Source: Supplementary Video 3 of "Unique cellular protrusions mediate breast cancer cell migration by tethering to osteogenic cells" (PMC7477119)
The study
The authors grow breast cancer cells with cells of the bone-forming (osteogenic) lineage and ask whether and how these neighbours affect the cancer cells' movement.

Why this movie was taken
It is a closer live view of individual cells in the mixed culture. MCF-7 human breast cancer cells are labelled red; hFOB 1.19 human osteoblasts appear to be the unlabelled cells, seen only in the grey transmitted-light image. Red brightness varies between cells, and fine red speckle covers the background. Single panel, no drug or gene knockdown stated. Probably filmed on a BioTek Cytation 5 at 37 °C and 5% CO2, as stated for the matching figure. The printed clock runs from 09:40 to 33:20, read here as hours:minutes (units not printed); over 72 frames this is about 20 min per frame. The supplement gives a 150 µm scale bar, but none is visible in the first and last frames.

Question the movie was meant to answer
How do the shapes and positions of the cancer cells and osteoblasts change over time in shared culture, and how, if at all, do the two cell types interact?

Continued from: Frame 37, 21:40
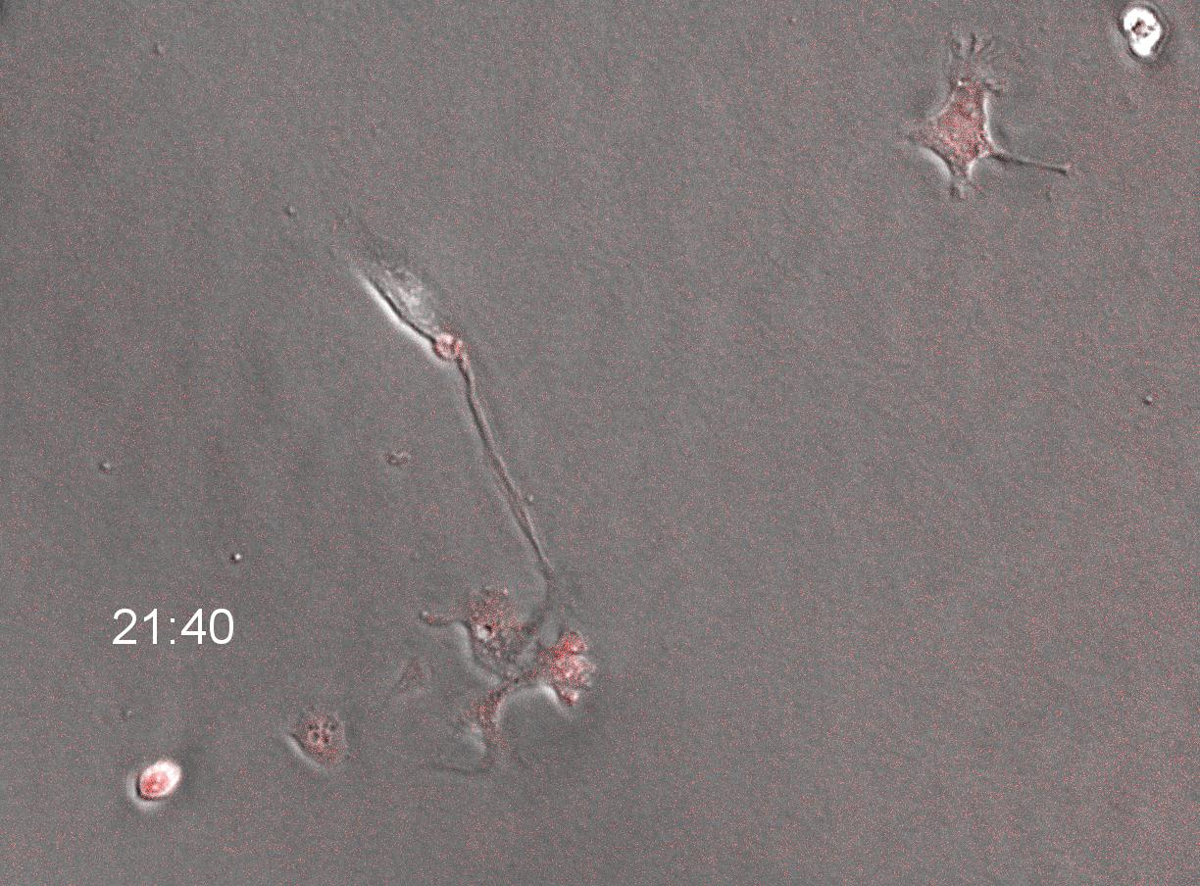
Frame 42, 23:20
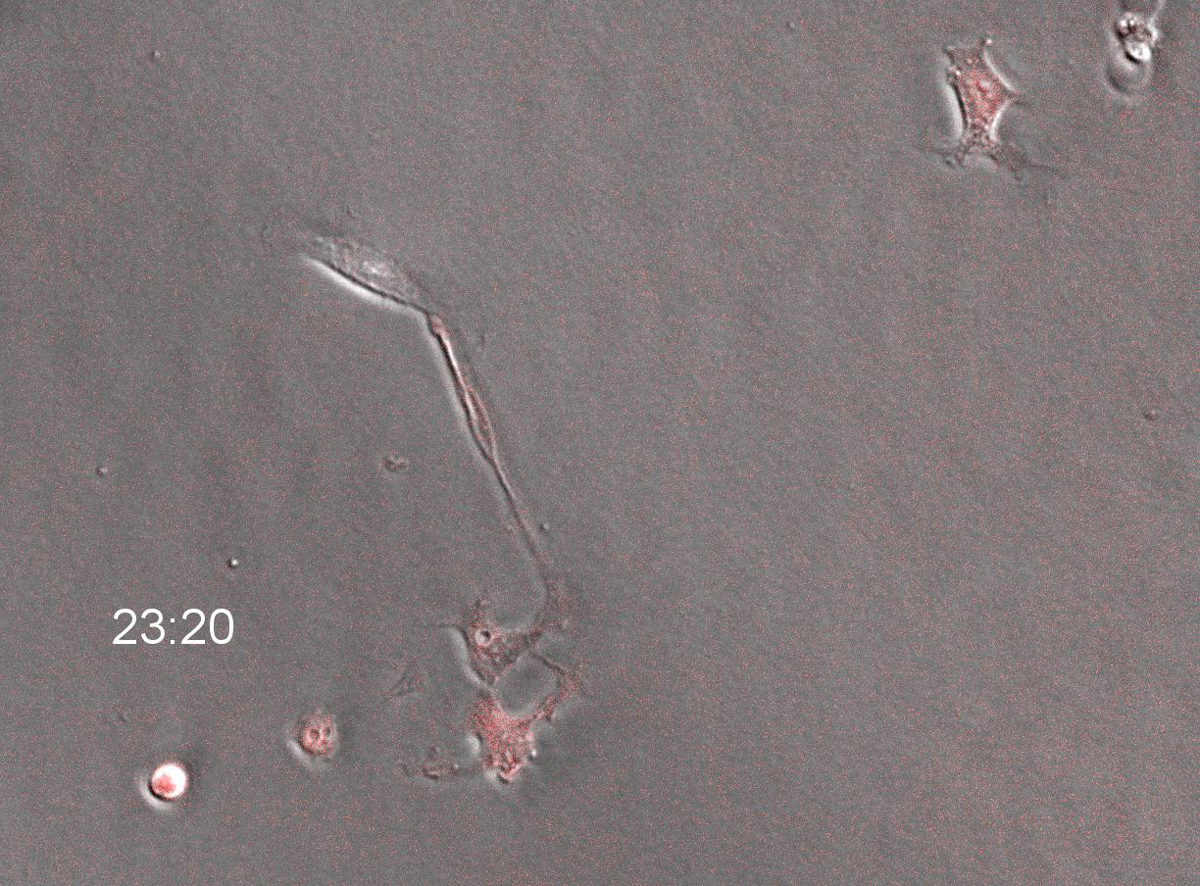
The labelled tether loses its docked knob while a second bulge starts out from the daughters' end, so delivery to the presumed osteoblast is neither permanent nor single. The knob rounds up brightly at the osteoblast's rear by 22:20 and is gone by 22:40. Meanwhile a spindle-shaped bulge, visible near the tether's base from 22:00, becomes clearly labelled and then shifts toward the osteoblast through 23:20. The knob may have retracted into this bulge, or a second packet may be following. The osteoblast's body gains no obvious label, so transfer remains unproven. It extends and widens its front away from the daughters without breaking the link.

The lower daughter reverses. Its ruffling lobe swells at 22:00, then its body draws back to its old rear by 23:20, leaving thin arms toward its sister and the tether's base. Probably the front failed to hold stable adhesions, and myosin contraction pulled it back.

The isolated MCF-7 cell withdraws its fan and spreads at the opposite end, again without osteoblast contact. The far rounded cell suddenly collapses at 23:20: its bright body shrinks into lumps, and large, clear blisters balloon out from it. This argues strongly for death with membrane failure, as in late apoptosis or necrosis, rather than mitosis.

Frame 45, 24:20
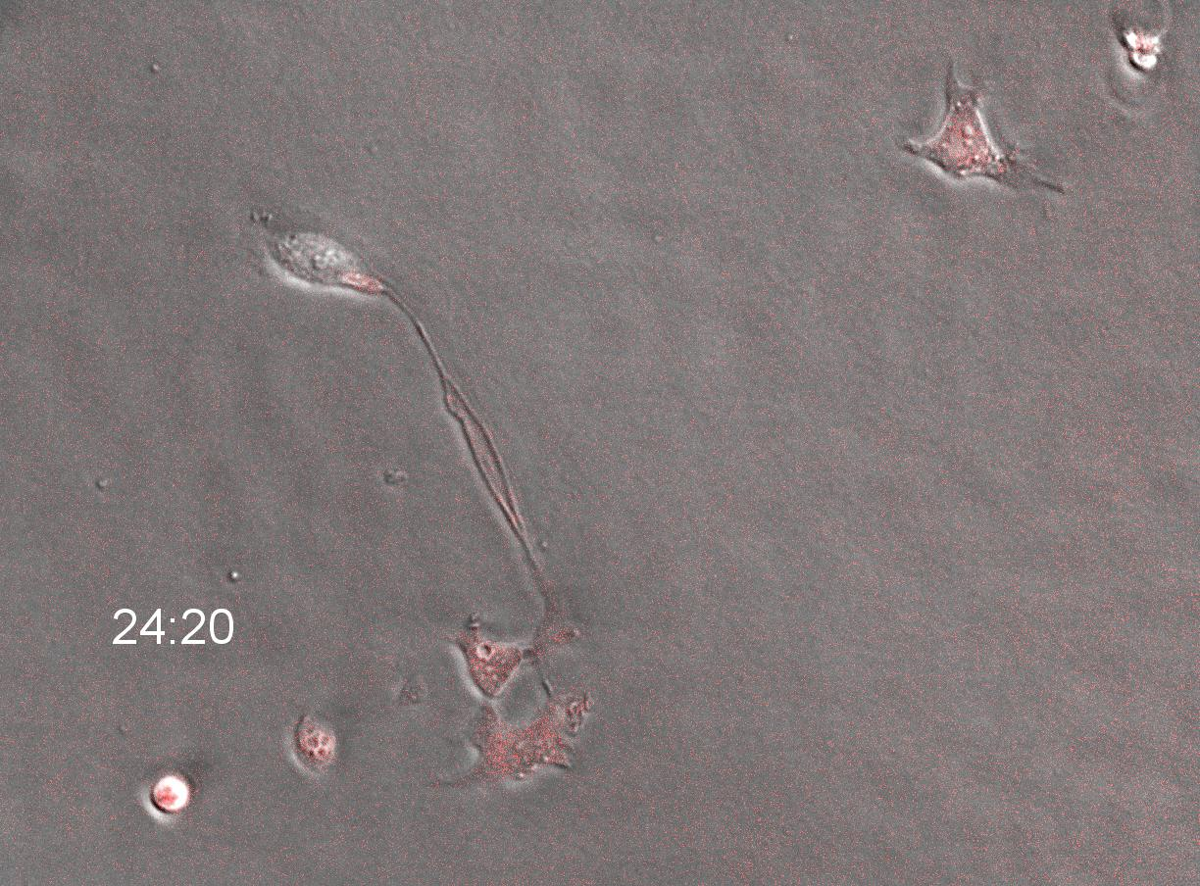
The labelled material on the tether now divides into two parts, one reaching the presumed osteoblast. The single spindle-shaped bulge lengthens by 23:40, and by 24:00 there are two: a faint one beside the osteoblast's rear, and a brighter one mid-tether. By 24:20 the first is a compact, labelled knob pressed against or overlapping the osteoblast's rear, while the second has widened and spread back toward the daughters. Parts of one strand that advance and spread back at the same time do not fit simple pulling; local contraction, membrane tension or active transport could each contribute. The label stays sharply bounded, so it has not visibly mixed into the osteoblast; docking, engulfment and simple overlap remain possible. The osteoblast meanwhile retracts its front and becomes short and thick, probably through myosin contraction, as it did after the earlier knob arrived.

The lower daughter re-spreads toward the tether's base, building a broad ruffled margin, so its previous retreat was temporary. The isolated MCF-7 cell becomes triangular and shifts toward its newly spread end. The other bright MCF-7 cell, near the dim one, has drawn in its processes and is round by 23:40. The collapsed far cell shows signal in the label channel from 23:40, after its blisters formed. It showed none while spread, so autofluorescence or dye taken up by the dying cell is plausible, although its earlier brightness could have hidden weak label.

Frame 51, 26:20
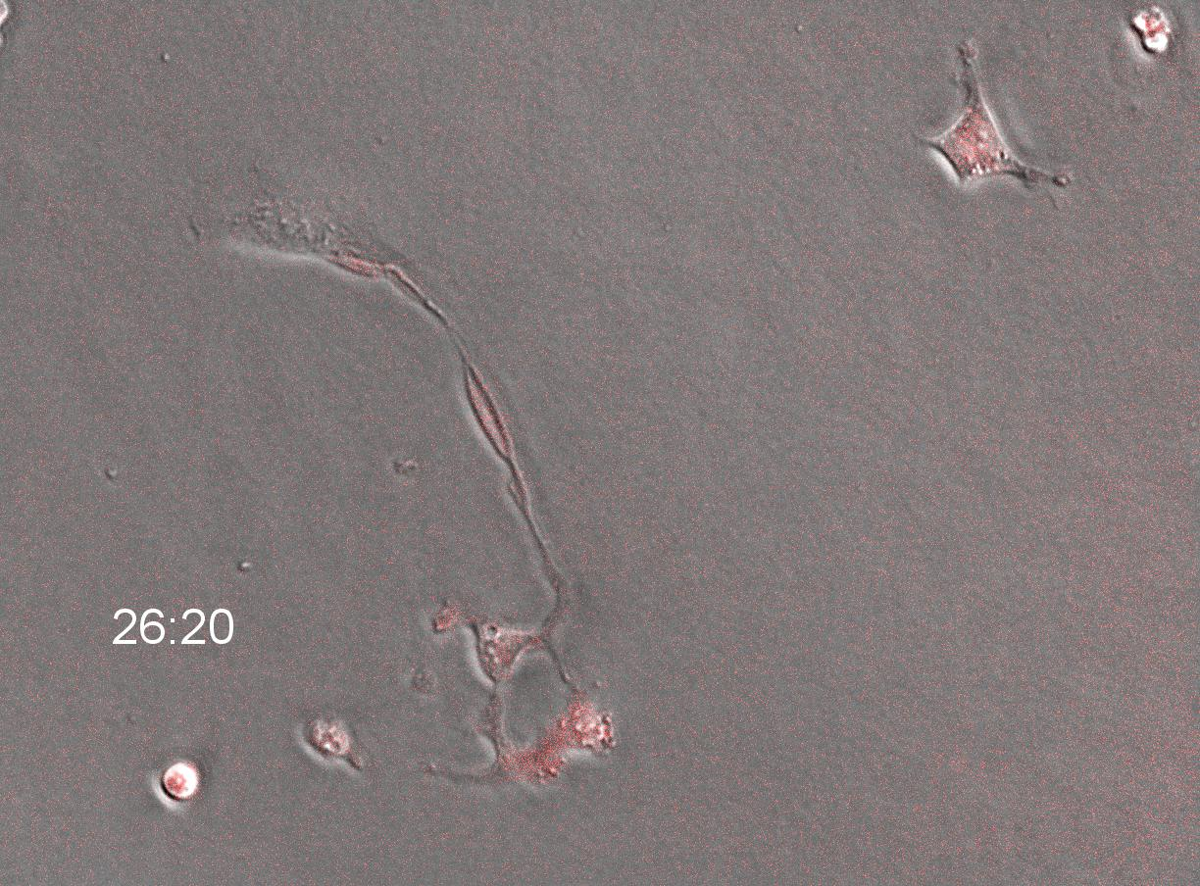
The labelled tether keeps feeding swellings toward the presumed osteoblast, and the knob at the osteoblast's rear stays docked. The knob rounds up by 24:40, then stretches into a streak along the osteoblast's edge from 25:20. It stays sharply bounded, so there is still no sign of label mixing into the osteoblast. The mid-tether bulge moves outward and compacts by 25:20. By 25:40 a small, beaded knot sits farther along, at the bend near the osteoblast, and by 26:00 it adjoins the docked streak. A new bulge swells nearer the daughters meanwhile and stays mid-tether to 26:20. The simplest reading is successive outward waves in one labelled protrusion, with the earlier bulge partly emptied into the knot, though some cytoplasm may also have flowed back; pictures twenty minutes apart cannot separate these.

The osteoblast flattens and extends a front away from the daughters while the knob remains, so docking need not keep it contracted.

The lower daughter stretches into an arc, then gathers by 26:20 into a thick, ruffled lobe with a thin trailing arm, still linked to its sister. The upper daughter twice extends a ruffled side process, so it can probe away from the tether. The isolated MCF-7 cell keeps remodelling its processes with little net movement.

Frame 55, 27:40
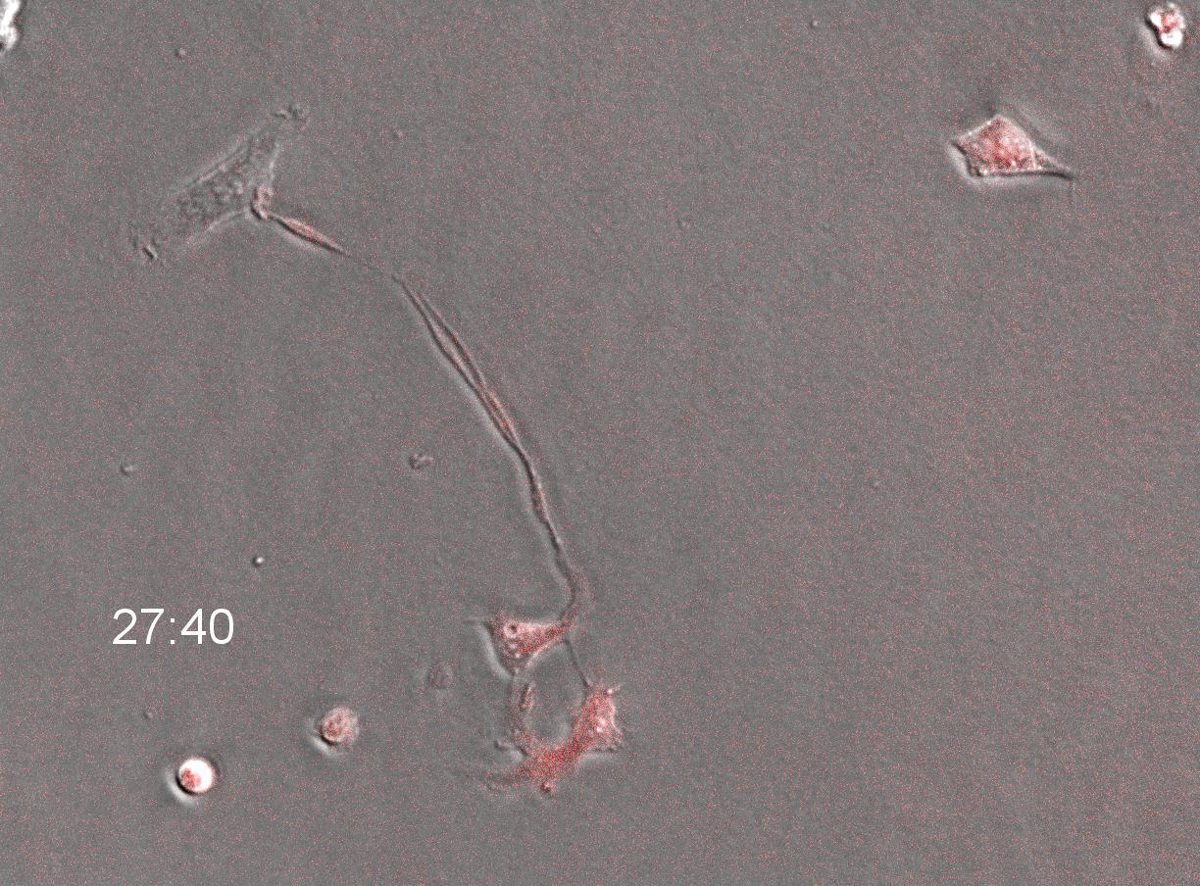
The presumed osteoblast turns its polarity about a quarter turn while still tethered. Its old front withdraws as the body gathers around the labelled knob by 27:00, then it spreads sideways. By 27:40 it has two opposite ends with the tether joined to its flank. Adhesion at the tether may suppress protrusion there and favour it elsewhere, but spontaneous repolarisation also fits. The tether straightens as the osteoblast shifts away, suggesting that it bears tension.

The labelled knob moves with the osteoblast, then draws out by 27:20 into a spindle just behind a small knot at its flank. Docking therefore looks like a deformable attachment, and the osteoblast's body still gains no obvious label. A second mid-tether bulge appears nearer the daughters by 27:00 and moves up to join the first by 27:40, again favouring local transport within the strand.

The upper daughter withdraws its side process. The lower daughter's ruffled lobe extends, then shortens, and both strands to its sister persist. The dim labelled cell and the isolated MCF-7 cell also pull in processes and become compact, so retraction does not require osteoblast contact.

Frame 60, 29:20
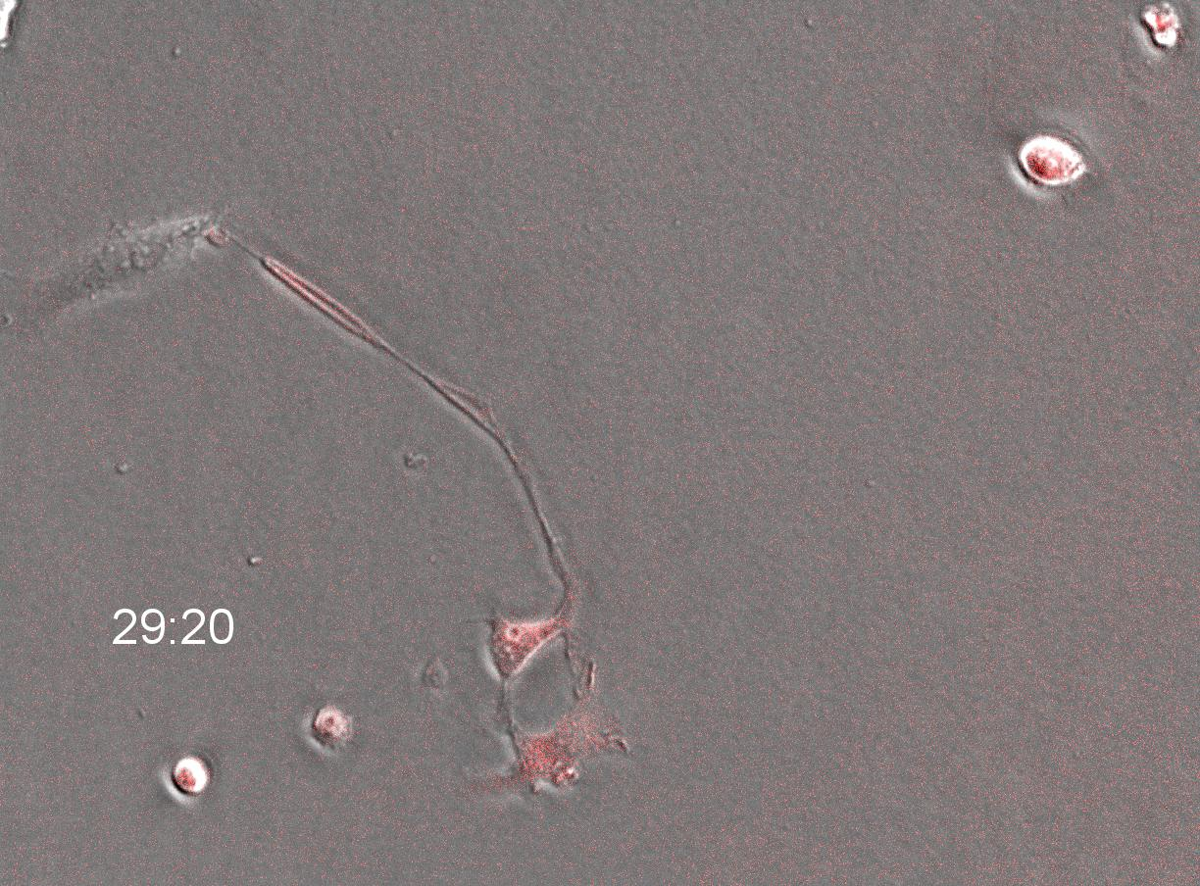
The presumed osteoblast commits to one direction, away from the daughters, with the tether now at its rear. Its sideways end withdraws by 28:20, the opposite end broadens and leads, and the body moves until its front nears the field edge at 29:20. While it turns, its tethered rear first comes back toward the daughters, and the strand shortens by about a tenth until 28:40. The tether may be contracting, or the turning osteoblast may be swinging its attachment inward. The strand then lengthens to nearly its former length by 29:20 without breaking, so the osteoblast probably drags the link while its front grips the substrate.

The mid-tether bulge moves up to the osteoblast's rear by 28:40, apparently merging with the nearer spindle, then lengthens. By 29:20 it is a long labelled spindle joined by a thin thread to a small labelled knob on the osteoblast, whose body still gains no obvious label. Traction may be redistributing cytoplasm in a daughter-derived process.

The lower daughter extends and withdraws a knob-tipped arm, then flattens, keeping both strands to its sister. The isolated MCF-7 cell retracts to a spindle by 28:40 and is compact and thick by 29:20. This could be mitotic rounding, as in the earlier division, but contraction or detachment also fits.

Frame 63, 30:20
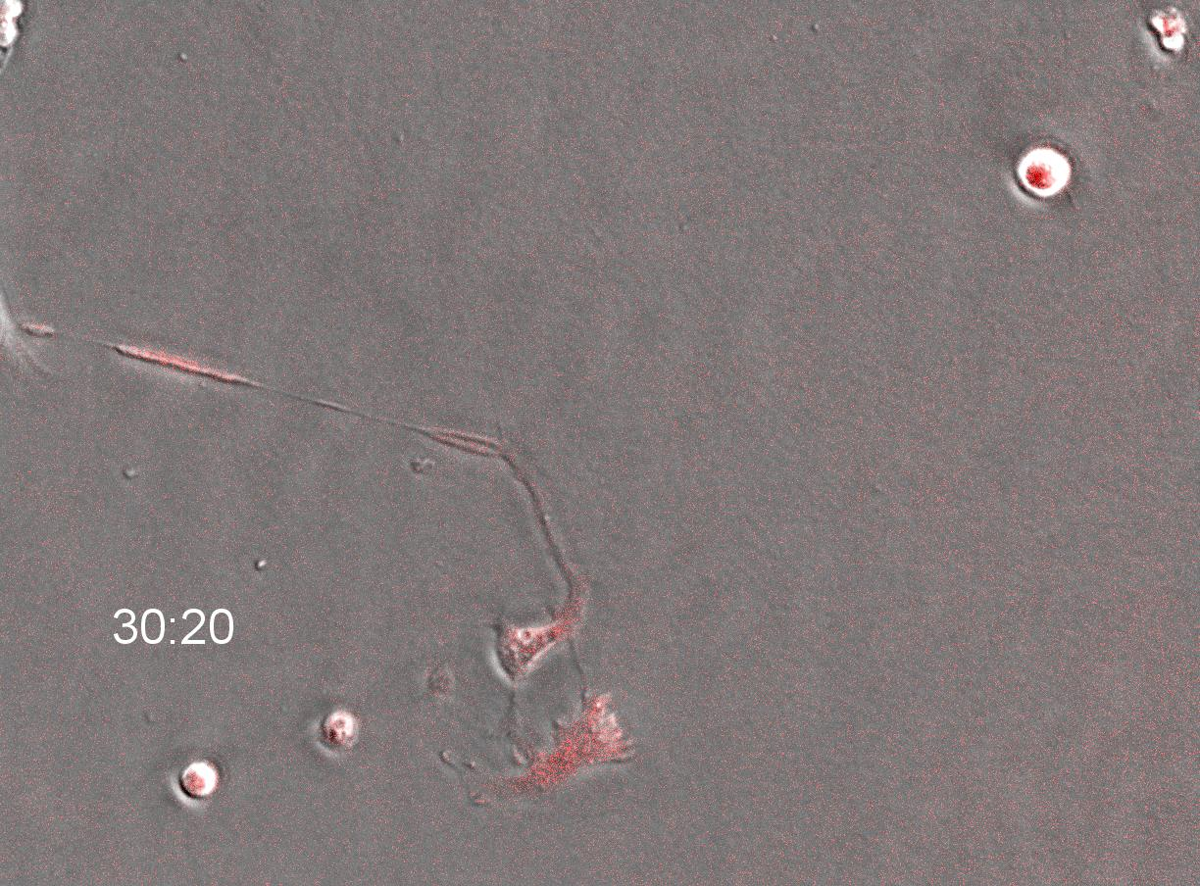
The presumed osteoblast pulls out of view with the labelled tether still at its rear, while the upper daughter barely moves. It shortens and thickens by 30:00, and only its fibrous rear remains visible at 30:20. The far half of the tether swings after it and stretches by about 40%, yet the half nearer the daughter keeps its path. The bend between them hardly shifts, so a probable substrate adhesion there shields the daughter from the pull. The label remains in a narrower spindle and a now drawn-out knob behind the osteoblast. This again suggests a deformable daughter-derived process, with no evident transfer.

The lower daughter takes in its knob-tipped arm and builds a ridged, spiky fan, probably by Rac-driven actin assembly, opposite a tapering tail. It keeps at least one strand to its sister.

The isolated MCF-7 cell is fully round by 30:00 and stays so, which strengthens mitotic rounding, but without visible cleavage, detachment or death remains possible.

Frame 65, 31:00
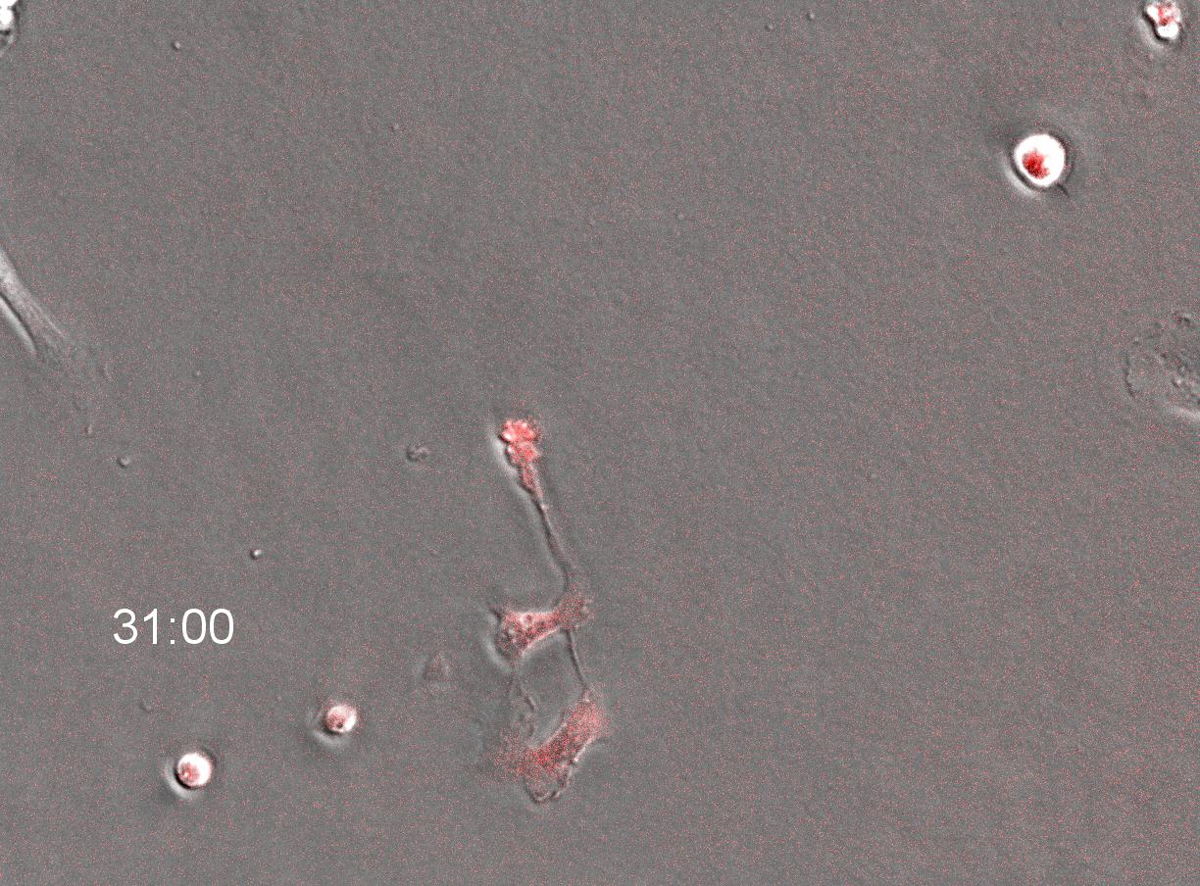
The tether lets go of the presumed osteoblast, and its labelled contents return toward the upper daughter. By 30:40 its far end is free and the labelled spindle has thickened and drawn back with its terminal knob. By 31:00 the whole far half has collapsed into a bright, lumpy mass at the old bend. The recoil strongly supports a daughter-derived process pressed against the osteoblast rather than bulk delivery, although minute transfer remains possible. Stored tension and actomyosin contraction probably drive it, bunching up excess membrane and cytoplasm. The stop at the bend fits the substrate anchor proposed earlier.

After release, an unlabelled fibrous end, probably the same osteoblast's, extends back into view. Its former rear may be becoming a front once freed of the tether.

The lower daughter loses its spiky fan, curves, and ruffles on the side away from its sister, keeping a strand to her. The isolated MCF-7 cell stays round without cleavage, and another flat, apparently unlabelled cell enters far away.

